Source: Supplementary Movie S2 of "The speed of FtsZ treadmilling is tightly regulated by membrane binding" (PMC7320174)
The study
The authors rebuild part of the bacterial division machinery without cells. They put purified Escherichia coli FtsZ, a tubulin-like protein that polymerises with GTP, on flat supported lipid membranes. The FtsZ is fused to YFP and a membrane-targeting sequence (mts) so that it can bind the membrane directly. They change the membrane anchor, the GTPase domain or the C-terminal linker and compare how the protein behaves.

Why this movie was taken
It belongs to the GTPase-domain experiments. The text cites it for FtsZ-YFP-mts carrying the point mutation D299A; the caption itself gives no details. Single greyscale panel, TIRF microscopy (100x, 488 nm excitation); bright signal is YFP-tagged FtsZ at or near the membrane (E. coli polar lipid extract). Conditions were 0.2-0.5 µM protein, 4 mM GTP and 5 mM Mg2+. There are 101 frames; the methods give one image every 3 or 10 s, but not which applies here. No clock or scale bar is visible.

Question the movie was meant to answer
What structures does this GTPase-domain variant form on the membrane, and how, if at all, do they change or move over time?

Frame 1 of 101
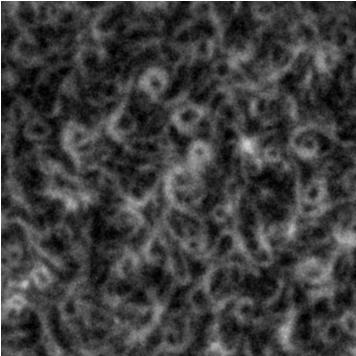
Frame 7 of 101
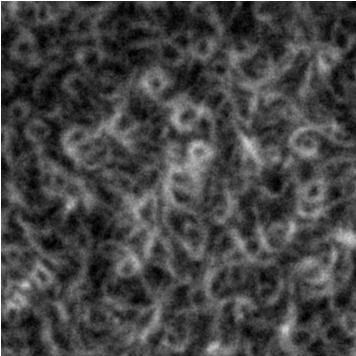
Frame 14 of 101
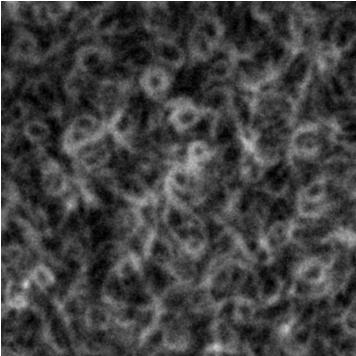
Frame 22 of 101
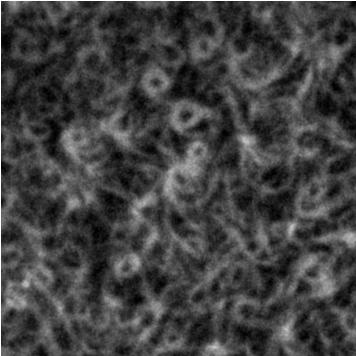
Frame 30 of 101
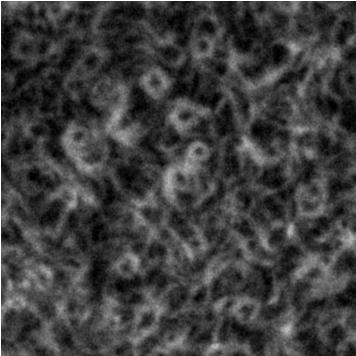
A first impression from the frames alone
Strands attached to rings join with the geometry expected of inflow into a clockwise vortex. Seen: the lowest ring repeatedly carries a tail running down from its left side (about 26-35, 55-58, 74-84, 98-101) and a straight band joining its upper left from the lower-left junction (about 43-49, 60-72). Notes report clockwise circulation on this ring. On a clockwise ring the left side moves upward and the upper left moves toward the upper right, so both attachments lie on the side where material travelling along the strand would merge smoothly into the ring. I did not see a clear, lasting tail with the opposite, outflow geometry here. Inference: strands may be polar feeder tracks that supply the ring, which would explain why an attached strand need not open it.

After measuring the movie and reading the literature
Most strands near FtsZ rings trail their rotation
In one film of rotating rings of a mutant bacterial division protein, 93 of 143 clearly angled side strands trail the clockwise rotation, as inflowing material would, but lasting movement of material into a ring along a strand was clear for only one ring, and inflow is not the general rule.

The decisive test of the feeder idea went against it as a general rule. Strands outside the D299A rings move inward in only 86 of 159 cases, although the same measurement reads clockwise rotation correctly on 246 of 320 arcs of the rings themselves. Separating treadmilling from gliding needs sparse labelling, which this movie lacks.

What is seen is narrower. The rings turn clockwise. The lowest ring carries a tail at its left side in 4 of 4 windows from frame 20, and intensity travels along it toward the ring at about 1.2 pixels per frame, beyond all 300 direction-randomised controls. The lower-left ring has the same geometry, but its inward motion is unsteady. The straight band from the junction has the right shape and no inward motion.

Across the field, 93 tails have inflow geometry and 50 outflow: a bias, with many exceptions. Tail counts lean the same way in the 2xmts movie (138/78) and the FtsA-anchor movie (50/25), but not in static D212G (99/97). A trace-free index agrees for D299A (24 of 30 sites against 11 of 21; p 0.004) and FtsA-mts, but not significantly for 2xmts. If each site gets one vote, however, D299A (21 to 11) cannot be told from D212G (19 to 13; p 0.80), and within a movie rotating sites are not significantly more biased than others. The bias is therefore probable, and its link to local rotation unproven.

The cause is inferred. Angular motion falls from 15 degrees per two frames on the D299A rings to none 11 pixels outside. Such slip would wind surrounding filaments into trailing arms, which have exactly the inflow shape without needing inflow. I think this is the most likely general cause, at about 0.4. It does not explain the lowest ring, whose tail keeps its angle while density runs into the ring; there, true merging is the better reading. Older filament ends trailing outside the ring remain possible.

The paper analyses rotation, diameter and speed only; its Fig 1 shows comma-like tails without comment, and the D299A pictures in the supplement could not be displayed. The nearest paper opened, PMC5979038, already describes gliding fragments joining into clockwise rings. What remains new is the handedness count and one example of sustained transport from a strand into a ring that persists.

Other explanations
1. Reader's feeder model: polar strands merge into and supply the ring (about 0.25 as the general cause; likely for the lowest-ring tail). For: that tail; S3 tails inward in 163 of 240, mean -0.54 [-0.71, -0.38]. Against: D299A 86 of 159 and FtsA-mts 36 of 80 inward; in S3 outflow-type tails also move inward (51 of 78), so direction does not follow geometry; junction band shows no inflow. That feeding keeps a ring closed was not tested.
2. Trailing ends of filaments already curled into the ring (about 0.2). For: polar growth with loss at the trailing edge (PMC5979038). Against: the lowest-ring tail lasts most of the movie with density crossing it.
3. Static shape handedness of the polymer, or crowding by neighbouring rings (about 0.1). For: site majorities do not separate D299A from D212G; D212G whole-tail sweep 107 vs 80; non-clockwise sites share the index. Against: D212G entry geometry 99/97 and index 11 of 21.
4. Chance or field-to-field variation (about 0.05). For: one field per variant, repeated windows share tails. Against: three rotating movies agree in tail counts; mirrored movie reverses sign.

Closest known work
Nearest: PMC5979038 (opened as passages). Same chimera family, clockwise vortices, polar curved filaments that glide by treadmilling, meet others, and close into rings; closed filaments open, fuse with neighbours or re-close. Left as new: a count of attachment handedness around mature rings, and one example of lasting inward transport along a strand into a persisting ring.
PMC10709145 (opened as passages): clockwise-biased curved paths; rings with comet-like structures and moving bundles; spiral patterns in simulation at low flexibility. Same physics; no inflow/outflow census in passages read.
PMC6917738: transient rings and a differential-movie polarity method that could test this. PMC6016244: clockwise swirls with ZipA. PMC8175707: both directions on cones. PMC11473364: alignment by death of misaligned filaments. All opened as passages; none of those passages reports handed attachment. The FtsA-FtsZ vortex paper of Loose and Mitchison was not found or read.

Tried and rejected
Universal inflow: rejected (50 of 143 tails are outflow-type). Junction band as feeder: no inward motion. Field-wide inflow in D299A: not significant, with a positive control that works. Bias shown to need local rotation: rejected as unproven. Smoothed flow along tails (74/102 inward) not relied on because it mixes in ring rotation. Flow code checked on synthetic tails, both motions and mirrored. Could not be run: sparse-label test of treadmilling versus gliding, and S5 census.

